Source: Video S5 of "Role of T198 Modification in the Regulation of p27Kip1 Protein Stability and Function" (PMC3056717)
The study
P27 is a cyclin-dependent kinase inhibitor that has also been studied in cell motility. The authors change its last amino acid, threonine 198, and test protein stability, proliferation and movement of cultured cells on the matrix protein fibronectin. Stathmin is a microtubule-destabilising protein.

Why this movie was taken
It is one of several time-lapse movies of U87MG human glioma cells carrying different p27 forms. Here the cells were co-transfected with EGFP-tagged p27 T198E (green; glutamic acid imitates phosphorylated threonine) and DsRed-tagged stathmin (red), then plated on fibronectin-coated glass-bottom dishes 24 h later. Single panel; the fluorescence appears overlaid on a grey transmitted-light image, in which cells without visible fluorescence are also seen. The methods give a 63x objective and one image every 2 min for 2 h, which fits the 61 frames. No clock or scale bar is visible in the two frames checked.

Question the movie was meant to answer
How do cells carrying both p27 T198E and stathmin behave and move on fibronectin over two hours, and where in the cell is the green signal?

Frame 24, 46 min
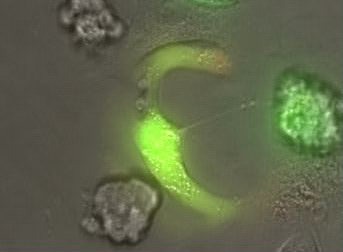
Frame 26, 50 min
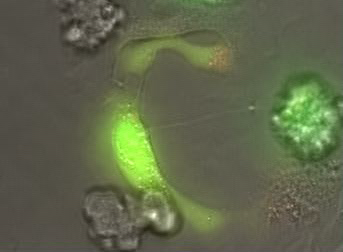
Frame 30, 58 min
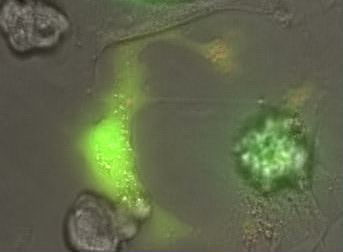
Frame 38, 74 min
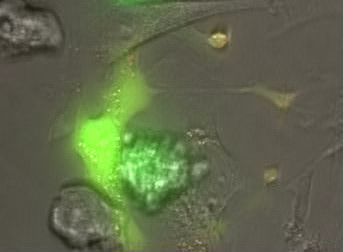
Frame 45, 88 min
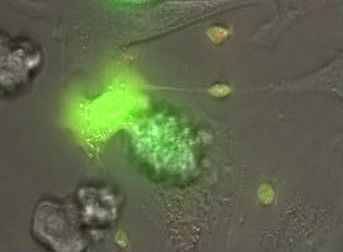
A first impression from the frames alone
A smooth, granule-free web at the root of the trailing fibre appears about 20-30 min before the cell reverses into that side. Seen: from about 58-60 min a smooth, EGFP-p27-filled web lacking the granules of the adjacent neck bulges from the concave (then rear) flank. The taut fibre leaves from its apex. It enlarges through 64-78 min and brightens by 82-84 min, and from 84-92 min the body occupies this side while the old convex front drains. The notes called the reversal retraction without a clear leading lamella, but this web may have been an early new front. Inference: an anchored retraction fibre may guide re-protrusion, with traction on it or membrane along it seeding a lamella at the old rear. Alternatively, cytoplasm squeezed by contraction passively inflates a tent of membrane held out by the fibre.

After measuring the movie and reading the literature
A small web appears where a fibre re-roots
In one crawling glioma cell, a thin trailing strand jumped to a new attachment point and within one to two frames a small smooth sheet was there; it stalled for about 16 minutes, and the cell turned into that side about 26 minutes later, after other tails had shortened or let go and a neighbour had touched it, so cause is unknown.

Cause is untested: this movie has no actin or adhesion marker and no cut fibre, and the event is one web in one cell, with 0 of 5 other movies clearly repeating it.

The central cell carries EGFP-p27 T198E and DsRed-stathmin. After snapping left at 44-54 min it is a crescent with an upper tail, a lower tail and a thin fibre running right to a remnant of red and green cytoplasm.

The web is real. Red minus blue, which excludes the green-only neighbour, puts the concave edge at x=136-139 until 58 min and 146 at 60 min. It looks free of the neck's granules; the count agrees but also reads zero where no web exists, so it is weak alone. The fibre leaves from its tip.

Earlier the fibre met the flank, with only a small cusp. Its line swung up over 46-56 min, having first swung down, then jumped about 25 pixels between 56 and 58 min; the web appears within frames 30-31. Which came first is unresolved, and two fibres remain possible.

The web is not a steadily advancing front. It shrinks at 64-66 min, steps out at 68, and its edge stays at 147-150 until 84 min. Its brightening is shared by the neck, but its area does not follow neck brightness, so squeezing alone fits onset poorly.

The reversal has two steps. At 70-76 min the upper remnant rounds, the fibre's distal remnant collapses and the lower tail leaves the cell outline. The body slides along the neck, then turns right from 86 min, about 26 min after the web. Tail events and neighbour contact (about 72 min) confound that lag. Against my reading, the fibre still meets the cell at 86 min and a line still runs beyond its bead, so it may still have been tense.

Other movies do not settle it. In S2 a cell left a corner sheet and rounded up away. In S3 the bay beside fibre-tipped corners refilled and a clipped outline shifted about 10 pixels that way, without the edge passing the corners.

The paper reports speed and paths only; Fig 6C shows no web or reversal. Nearest opened paper: sheets at twine bases on suspended fibres; respreading along retraction fibres is also known. I favour ordinary concave-edge mechanics at about 60% (inference). What is left as new is the coincidence of re-rooting and web, once.

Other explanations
1. Fibre-seeded new front that steers the reversal (first reader), about 17%. For: web precedes the turn by about 26 min and lies where the body goes; fibre still attached at 86 min; S3 bay refills, with the clipped outline's centroid moving about 10 px toward the web side (x 47 at frame 37, 57 at 61). Against: edge flat 68-84 min; distal remnant collapses at 74-76 min; first body motion is along the neck, not the fibre; the S2 cell left its corner sheet. Test needed: actin, paxillin, fibre cut; not runnable.
2. Passive inflation as cause of onset, about 8%. For: web and neck brighten together later. Against: neck signal flat at onset (76 to 75), and over frames 36-43 the neck brightens 81 to 132 without web area growing. Limit: values include haze (about 62 before the web).
3. Round neighbour alone causes the turn, about 12%. For: contact from about frame 37, then both shift right. Against: cannot explain web onset, which precedes contact. As a contributor it is not excluded.
4. Two fibres rather than one re-rooting: possible within explanation above, since the jump falls between frames; the swing in frames 24-29 and a similar distal dot favour one.
5. Artefact or colour bleed: about 3%; seen in red minus blue at three thresholds.

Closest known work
Nearest opened: PMC7374753: cells on suspended fibres extend twines; a triangular lamellum forms at the twine base and fills in. Same: triangular sheet at the root of a thread. Differs: newly extended threads, suspended nanofibres, growth at about 0.1 um/s; here an old trailing fibre on a flat dish and a sheet that stalls.
PMC7614879 (opened): retraction fibres guide daughter-cell respreading after mitosis. Same: return along fibres. Differs: mitotic exit.
PMC8257581 (opened): cells reverse into their own footprint. Differs: deposited footprint, no fibre web.
PMC4167701 (opened): filopodial adhesions mature as lamellipodia advance. Differs: leading edge.
PMC5863766 (not opened; abstract): rear-driven against front-driven migration onset.
Left as new: only the coincidence of a fibre's re-rooting with a sheet at its root in an interphase cell, n = 1.

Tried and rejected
Texture-correlation drift test: low scores, erratic shifts. Fibre line fits at frames 37, 38 and from 40: captured by the neighbour or ambiguous. Green-minus-blue centroid: contaminated by neighbour, replaced. Passive inflation as cause of onset: not favoured. Granule count as a stand-alone proof of smoothness: dropped, because the box also reads zero without a web. S2 and S3 outlines: S2 contaminated by the upper cell, S3 clipped at the frame edge, so coarse only. My first statement that S3 shows no move to the web side is withdrawn: its clipped centroid shifts about 10 px that way.

